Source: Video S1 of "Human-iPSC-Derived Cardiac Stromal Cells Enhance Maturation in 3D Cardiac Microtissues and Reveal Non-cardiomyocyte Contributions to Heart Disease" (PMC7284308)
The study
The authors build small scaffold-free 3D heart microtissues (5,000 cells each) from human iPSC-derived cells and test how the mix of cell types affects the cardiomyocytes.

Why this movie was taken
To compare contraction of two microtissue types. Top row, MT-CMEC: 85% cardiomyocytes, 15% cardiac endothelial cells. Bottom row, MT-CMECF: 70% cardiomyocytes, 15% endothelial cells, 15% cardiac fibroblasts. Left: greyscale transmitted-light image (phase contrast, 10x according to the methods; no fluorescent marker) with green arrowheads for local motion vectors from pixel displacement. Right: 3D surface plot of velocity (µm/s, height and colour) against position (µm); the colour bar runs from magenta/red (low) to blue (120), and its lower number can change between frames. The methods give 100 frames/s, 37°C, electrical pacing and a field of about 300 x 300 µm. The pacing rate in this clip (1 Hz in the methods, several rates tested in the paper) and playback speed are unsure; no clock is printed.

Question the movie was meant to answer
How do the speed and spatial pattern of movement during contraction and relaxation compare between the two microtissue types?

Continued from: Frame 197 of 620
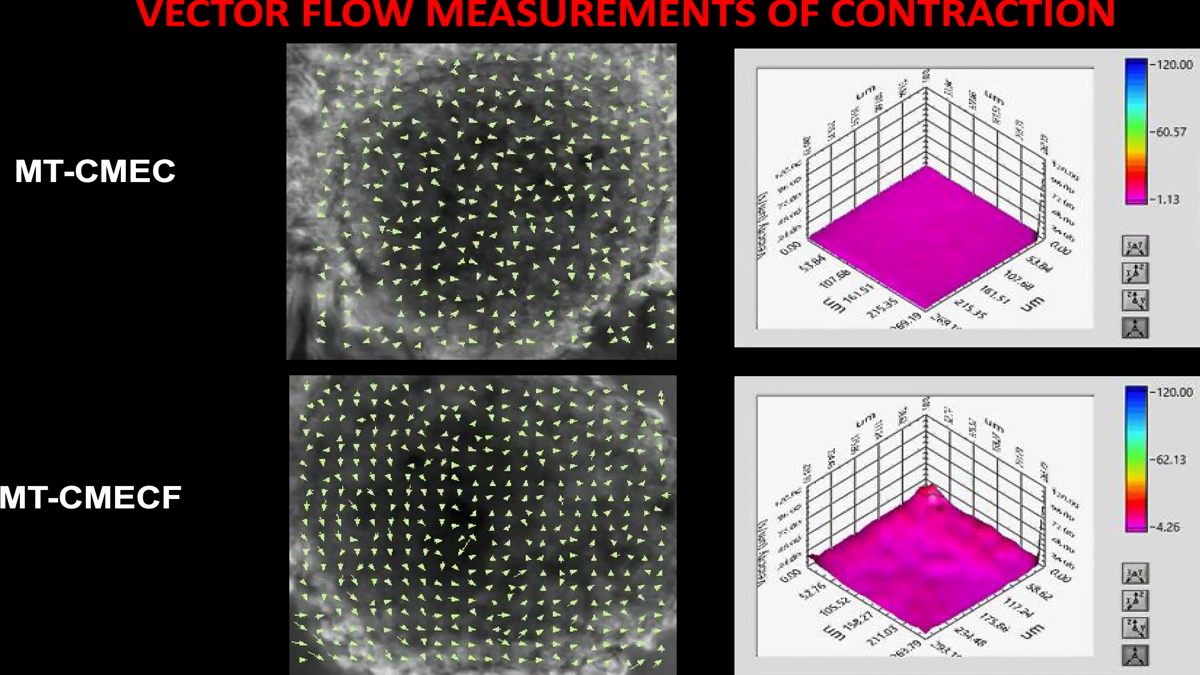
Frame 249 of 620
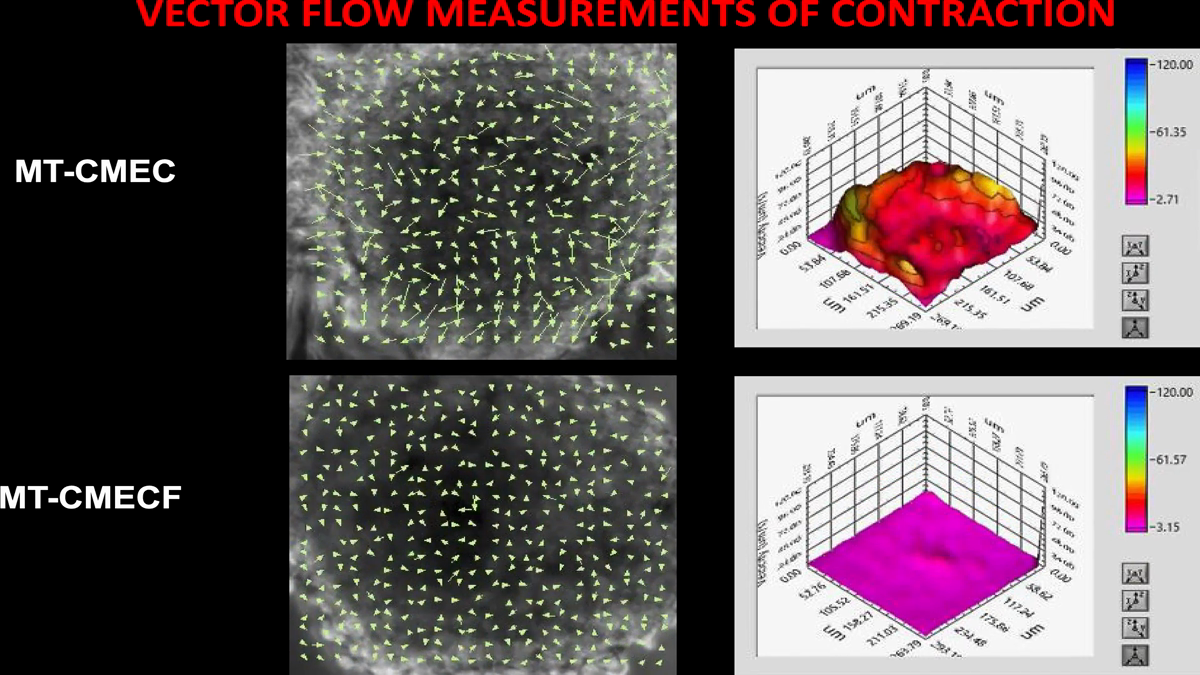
MT-CMEC finally leaves diastole and starts its own beat, while MT-CMECF has completed its beat and rests. Starting from stillness, this is most likely shortening: calcium has probably risen almost together in coupled myocytes. Its velocity surface lifts in patches along the periphery, then within a few frames becomes a nearly complete ring of roughly 40–50 µm/s around a slower core and levels off. In MT-CMEC this surface runs about ten frames ahead of the tissue image and its vectors, so the tissue itself has barely moved and its first longer vectors are only now appearing.

The ring differs from MT-CMECF's lopsided start along one flank. It would fit myocytes pulling toward a common centre, where movements cancel, but the vectors are still too short and mixed to show direction, and some twist is possible. A corner outside the tissue stays nearly still, so the whole field is not simply shifting.

MT-CMECF's last edge motion fades into unaligned vectors, and the faint mid-field rise is still there at rest, supporting a tracking artefact. The offset between beats does not measure conduction or activation delay.

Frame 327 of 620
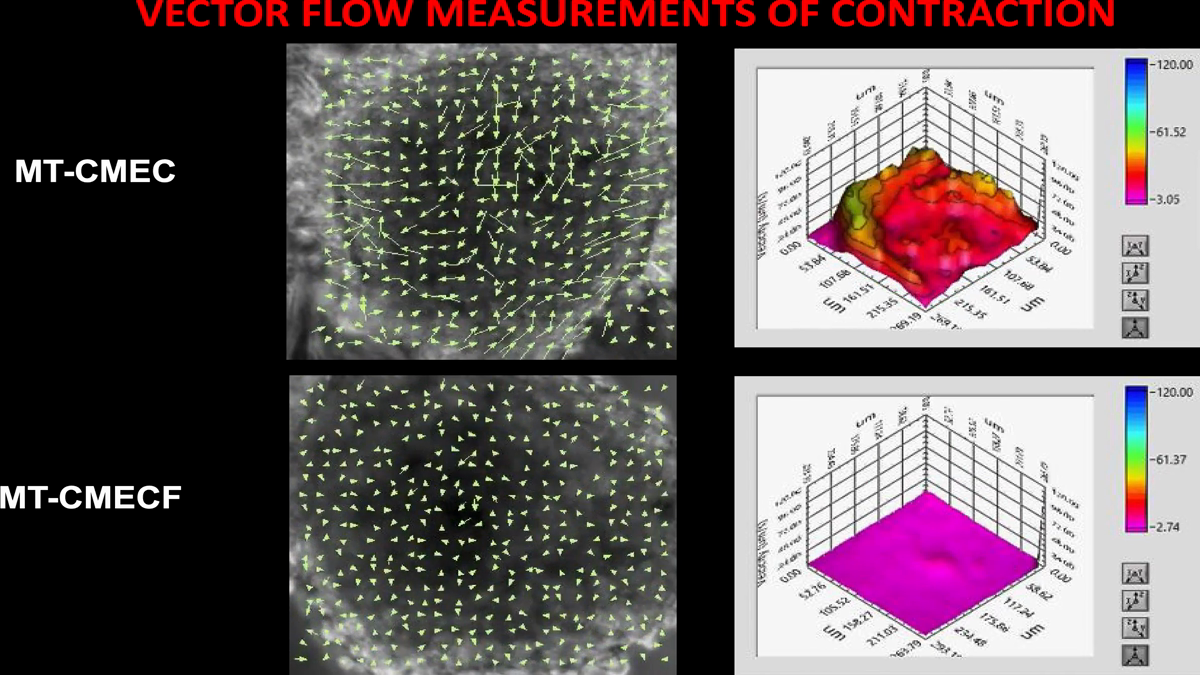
MT-CMEC has finished shortening, held that state and begun to relax. Its rim slows from nearly 50 µm/s to near the floor, stays there for about 20 frames, then a similar ring of about 50 µm/s rises quickly. The two side flanks, which had moved inward, now move outward, favouring re-lengthening over a second beat. The pause is therefore probably held peak shortening, with crossbridge force balancing elastic load until calcium removal lets recoil win.

The shortening was not the even squeeze that the speed ring suggested. The tissue in view narrowed by about 3% between its flanks, while the lower rim slid outward and along the margin, lengthening the other axis by roughly 1.3%. Myocytes keep their volume, so cells aligned mainly across the tissue would thicken at right angles as they shorten; uneven attachment is an alternative.

The pause looks longer than MT-CMECF's turnaround on the velocity plot, but both tissues stayed within about 5% of peak shortening for about 25 frames. A slower tissue simply drops below visible speed sooner, so the pause alone does not point to slower calcium clearance. MT-CMECF remains at rest.

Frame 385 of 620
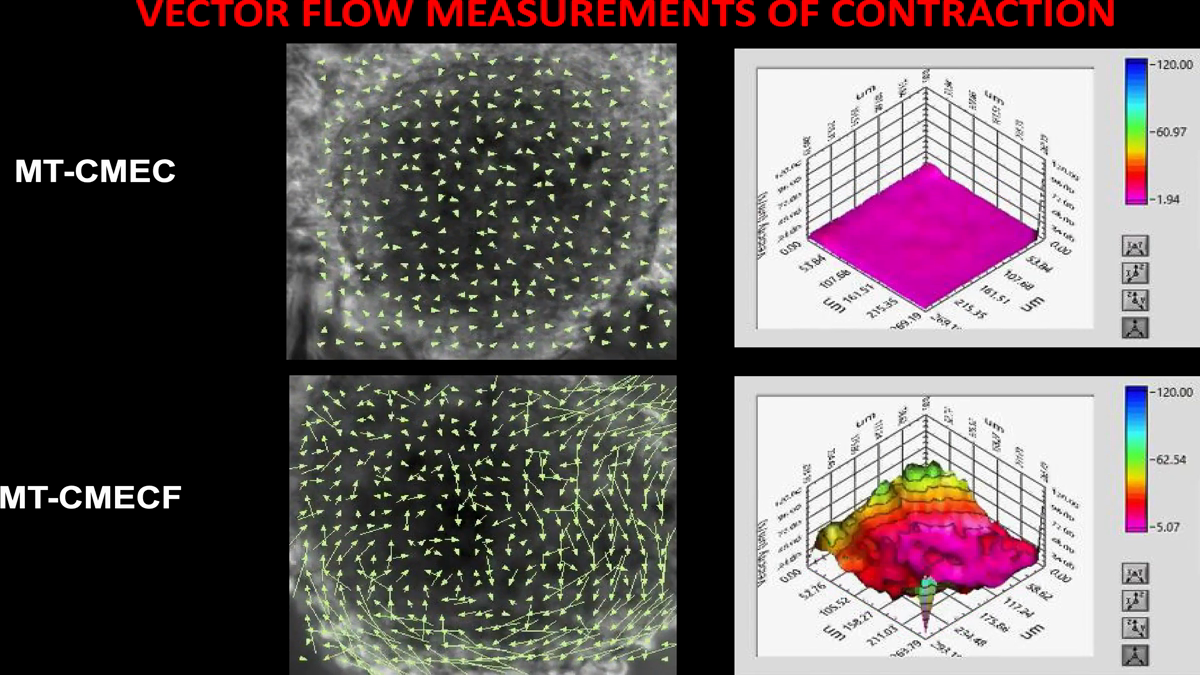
MT-CMECF starts a second beat from rest, while MT-CMEC finishes re-lengthening and returns to diastole. MT-CMEC's rim falls quickly from about 50 to roughly 20–30 µm/s, then almost to the floor. As its flanks move outward the lower rim moves back inward, so the narrowing and the bulge reverse together, as expected when crossbridges detach and stored elastic strain is spent. Its position recovers over about 35 frames, similar to or slightly longer than MT-CMECF's 30, and it stays more than half shortened for about 70 frames against 60. That longer contraction could come from a longer action potential or slower calcium clearance, if playback is equal.

After a long quiet period, MT-CMECF reaches about 60 µm/s within about four frames. The pattern repeats: tissue near the same upper corner moves inward, while the flank and lower rim slide around a slow core. This makes a chance tissue shift unlikely and suggests a stable twisting contraction set by myocyte alignment or attachment. Activation order alone is a weaker explanation. Beat onsets lie nearly 290 frames apart, but the uncertain playback speed prevents a firm beating rate.

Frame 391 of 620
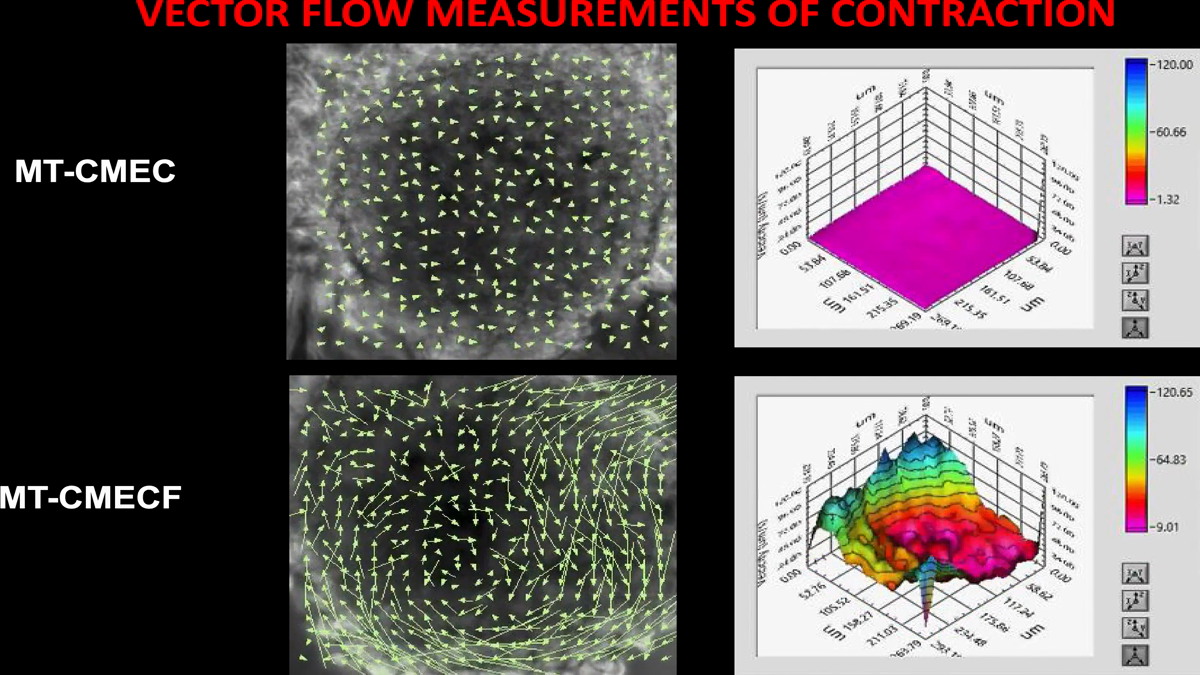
MT-CMECF is approaching maximum shortening speed in its second beat, as sarcomere shortening still outpaces the tissue's elastic and viscous load. Its fastest periphery rises from about 60 to roughly 100 µm/s, with most of the gain early and little afterwards, so crossbridge recruitment and load are probably coming close to balance. The core stays slowest while the flank and lower rim keep sliding around it, and the rising lower number on the scale fits wider recruitment.

This closely matches the first beat's speed and pattern, so the fast, twisting contraction is reproducible in this tissue. It is about twice MT-CMEC's 50 µm/s despite fewer cardiomyocytes, but sliding and twisting add to speed, so this does not show stronger contraction.

The steep drop on the velocity surface again lies where the fast lower rim meets an almost motionless corner of the field, where the vectors are tiny. MT-CMEC remains at rest.

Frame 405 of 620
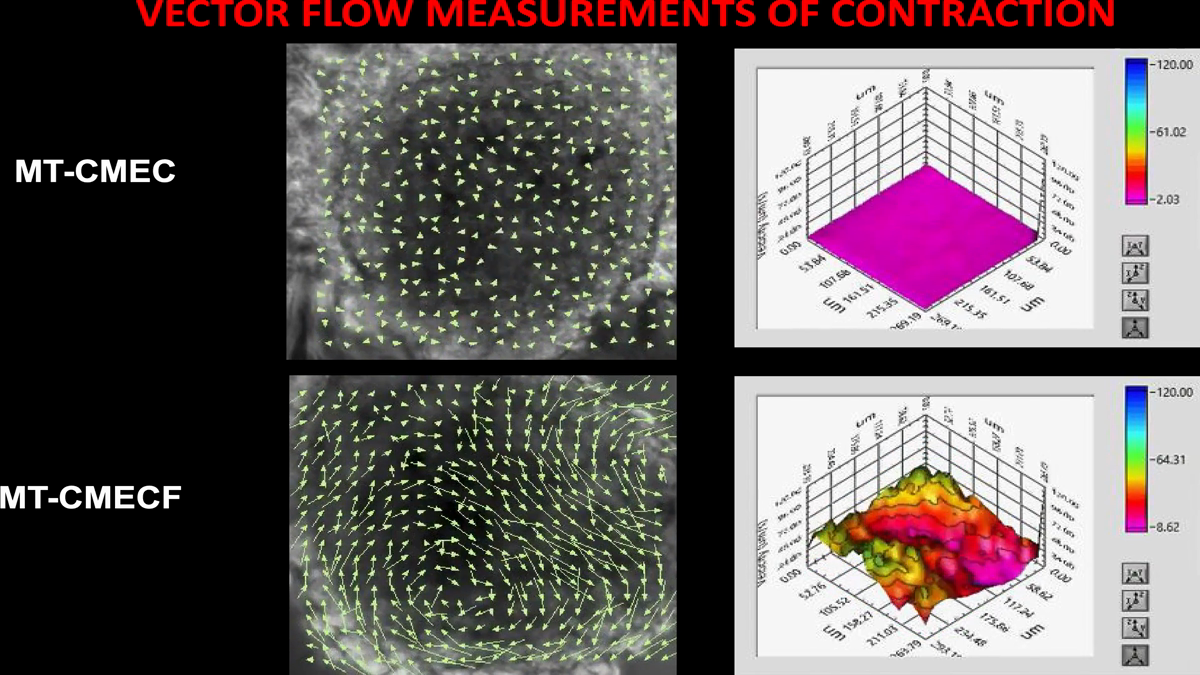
MT-CMECF has passed its top shortening speed in the second beat and is slowing while still contracting. Its fastest flank stays near 100 µm/s briefly, then falls steadily to about 50–60, and tissue near the upper corner keeps moving inward without a general reversal. Slower movement need not mean weaker pull: loaded muscle shortens more slowly, so tension may still be rising as the tissue stiffens against its own compression.

The slowdown is again uneven. The flank loses most speed, inner and lower tissue holds about 40–60 µm/s, and mid-flank vectors swing from along the margin to outward. The first beat showed the same sequence and similar speeds about 288 frames earlier, so regional timing, including the probable pulling of this flank by stronger neighbours, looks built into the tissue rather than random.

The drop between the lower rim and the still corner shrinks as the rim slows, as a moving-to-still boundary should. MT-CMEC remains at rest.

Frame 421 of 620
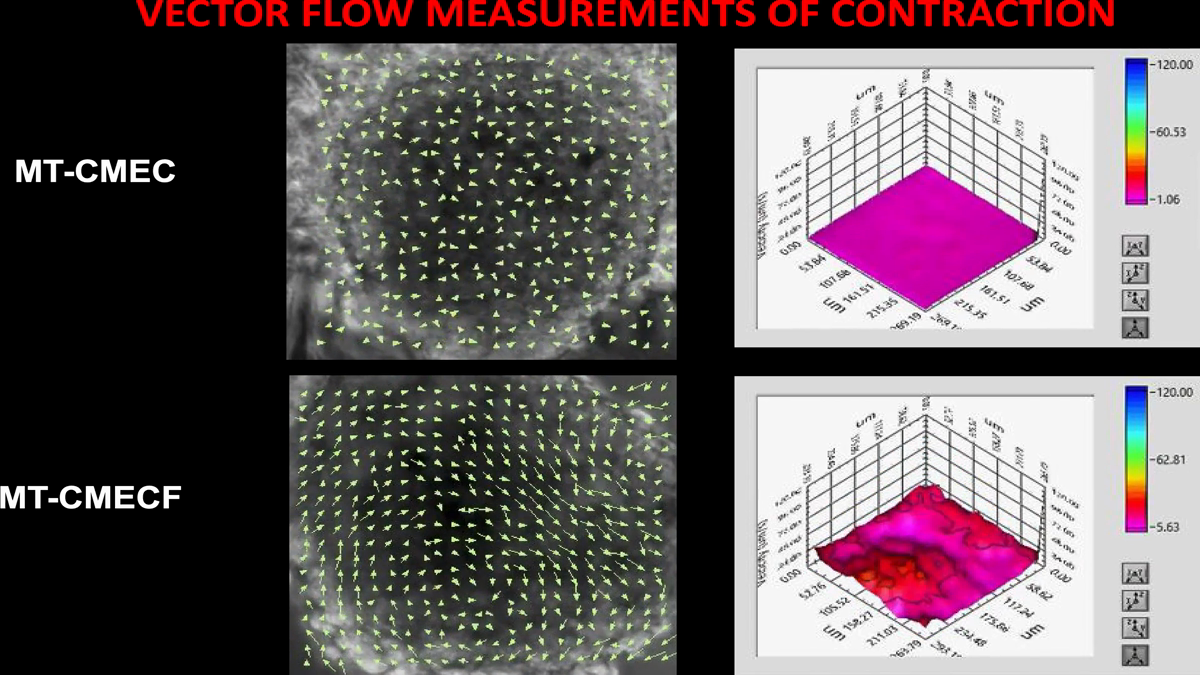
MT-CMECF is nearing peak shortening in its second beat, with crossbridge force probably close to balancing the load of the compressed tissue. Its fastest regions slow steadily from about 60 to roughly 30–35 µm/s, and the vectors shrink while mostly keeping their directions. Without a general reversal, re-lengthening has not visibly begun, even if calcium is already being cleared.

The same patch between core and flank moves longest, as in the first beat, so its late movement is a stable regional property. Its myocytes may stay active longer, but its outward vectors make passive displacement by stronger neighbours a good alternative. Tissue on the opposite side moves inward, in broadly the same direction as this patch, so part of the motion is probably a sideways shift of the tissue rather than local shortening. That is another reason not to read MT-CMECF's higher speed as stronger contraction.

MT-CMEC remains in diastole, with only short, unaligned vectors.

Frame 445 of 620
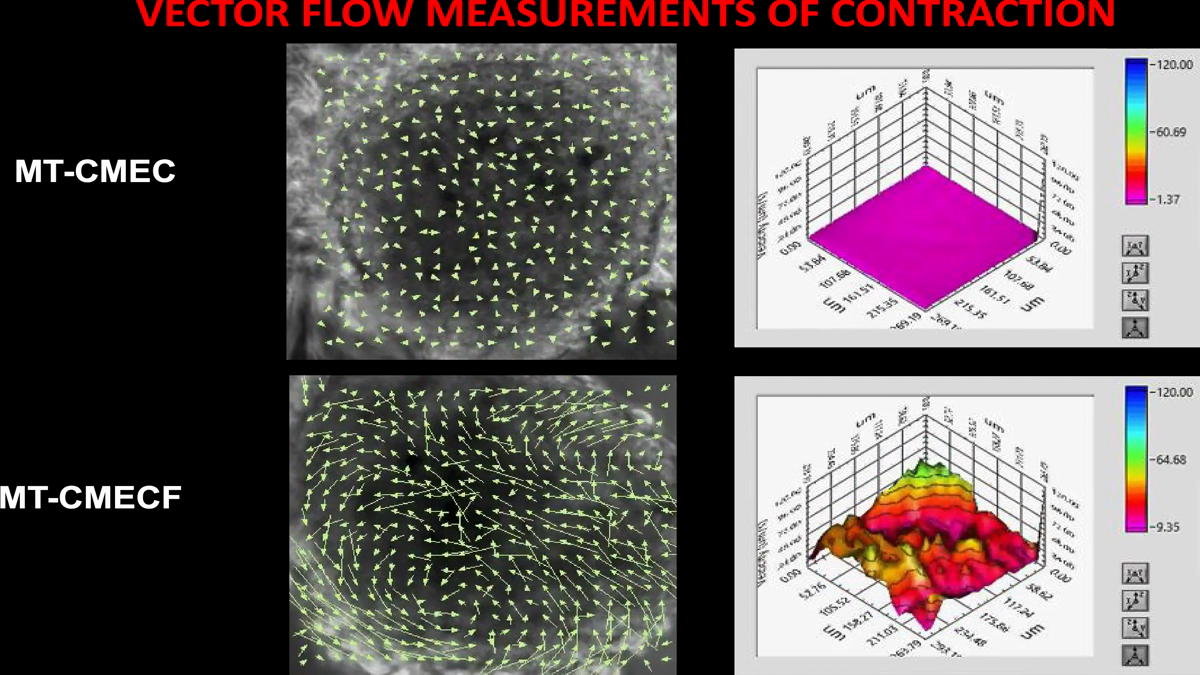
MT-CMECF passes through peak shortening and begins relaxing from its second beat. Its speed sinks from about 30 µm/s almost to the floor, stays low for roughly eight frames, then rises abruptly to about 60 µm/s. The flank that was pushed outward now moves inward, while the opposite side moves outward, so this is recoil rather than renewed shortening. As calcium clearance lets crossbridges detach, stored strain can drive re-lengthening; in other heart muscle, compressed titin and matrix probably supply such restoring force (PMC8649710), but neither is visible here.

Much of the tissue travels in broadly the same direction, opposite to its late contraction drift, supporting the return of a sideways shift. Long vectors curving along the lower rim add probable untwisting. At peak shortening the tissue in view had turned by about 2° and lost only 1–2% of its area. MT-CMEC lost a similar area in its beat while turning about 0.6°, so much of MT-CMECF's extra speed went into rotation rather than greater shrinkage.

The first beat reached the same stage about 290 frames earlier, so relaxation timing is reproducible too. MT-CMEC remains at rest.

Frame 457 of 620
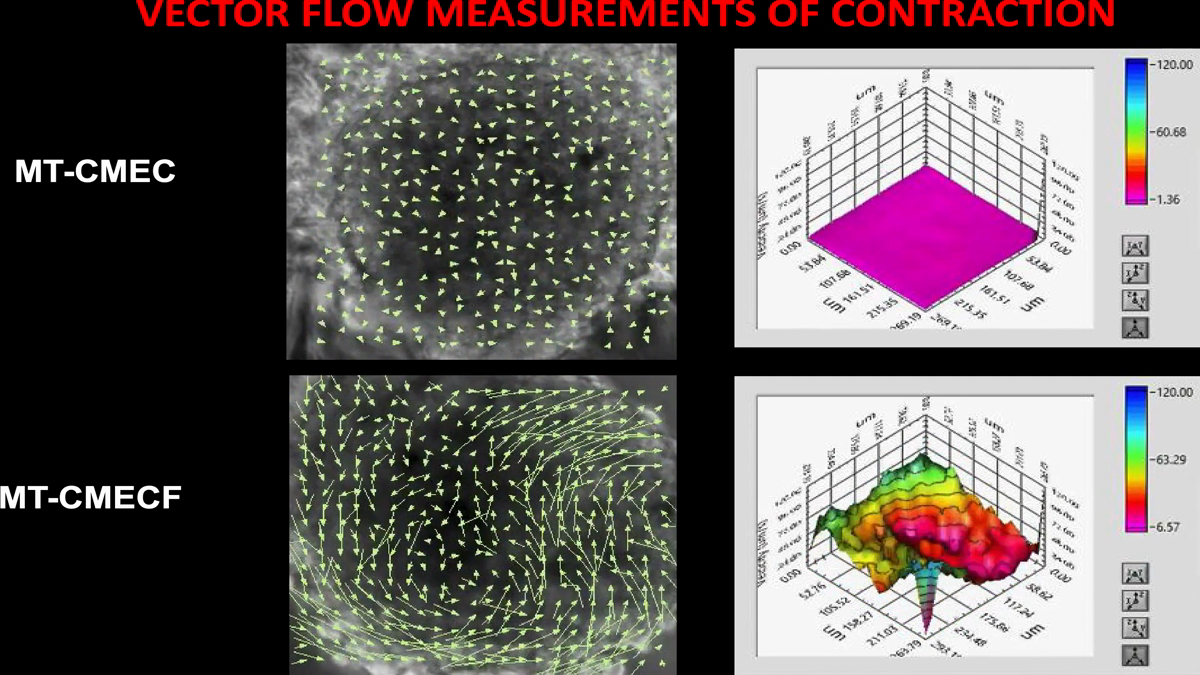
MT-CMECF reaches and just passes its fastest re-lengthening of the second beat, as falling crossbridge tension lets stored elastic strain drive recoil against viscous drag. Its fastest flank climbs from about 60 to nearly 80 µm/s, with part of the lower rim near 90, holds there for a few frames, then begins to slip. Relaxation again peaks below the roughly 100 µm/s of shortening, but well above the roughly 50 µm/s seen in MT-CMEC's recoil.

The recoil also changes form. Early on, one flank moves inward across the tissue. By the end its vectors have swung along the margin, and motion circulates around a widening slow region near the core. The sideways return is therefore probably fading before the untwisting does, so the centre of rotation settles inside the tissue. The first beat made the same switch about 290 frames earlier, which favours fixed tissue architecture or attachment over chance differences in calcium clearance.

MT-CMEC remains at rest.

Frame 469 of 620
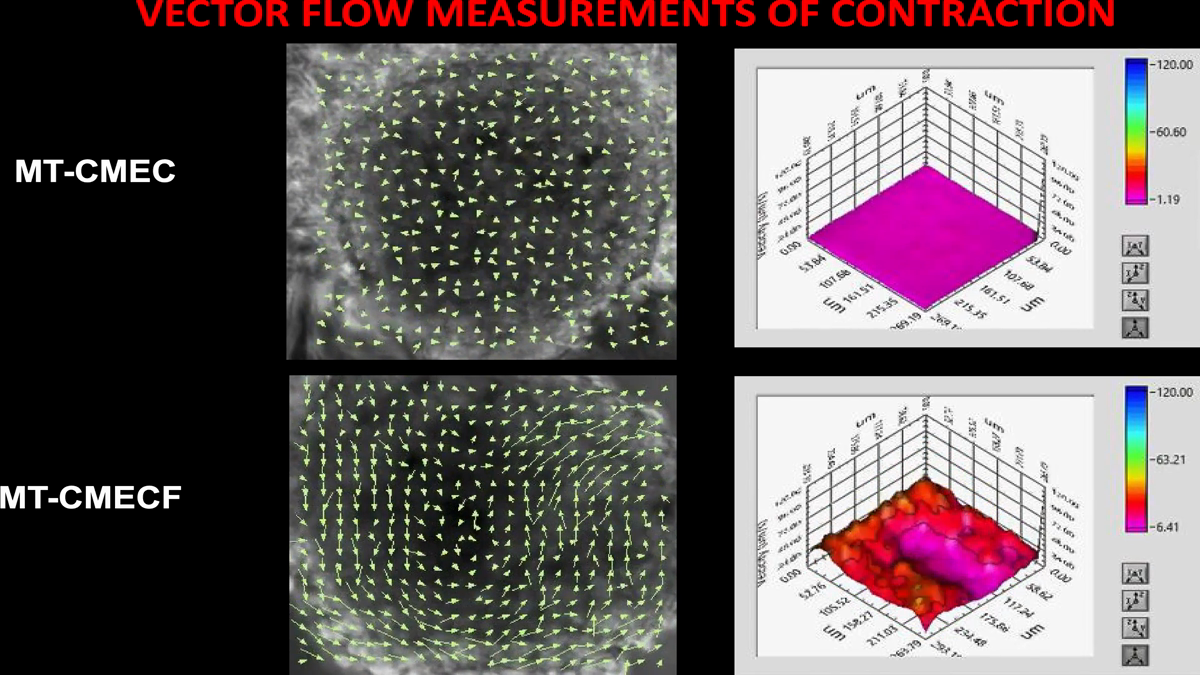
MT-CMECF is slowing through the later part of its second re-lengthening, probably because the elastic strain stored during contraction is running down. Its fastest regions fall gradually at first from about 85 µm/s, then more steeply to roughly 35–40. In tissue this small, inertia should be negligible, so recoil speed should follow the balance between restoring force and viscous drag, with any crossbridges still attached adding resistance.

The vectors shrink across the flanks and lower rim while mostly keeping their circulating directions. Untwisting is therefore losing drive across the tissue, rather than stopping in one region while others continue. The slow area around the off-centre pivot keeps widening, but a uniform fall in speed would produce this too, so it need not mean that the core relaxes first.

The first beat reached a similar stage about 288–290 frames earlier, so the slowing phase is also reproducible. MT-CMEC remains in diastole.

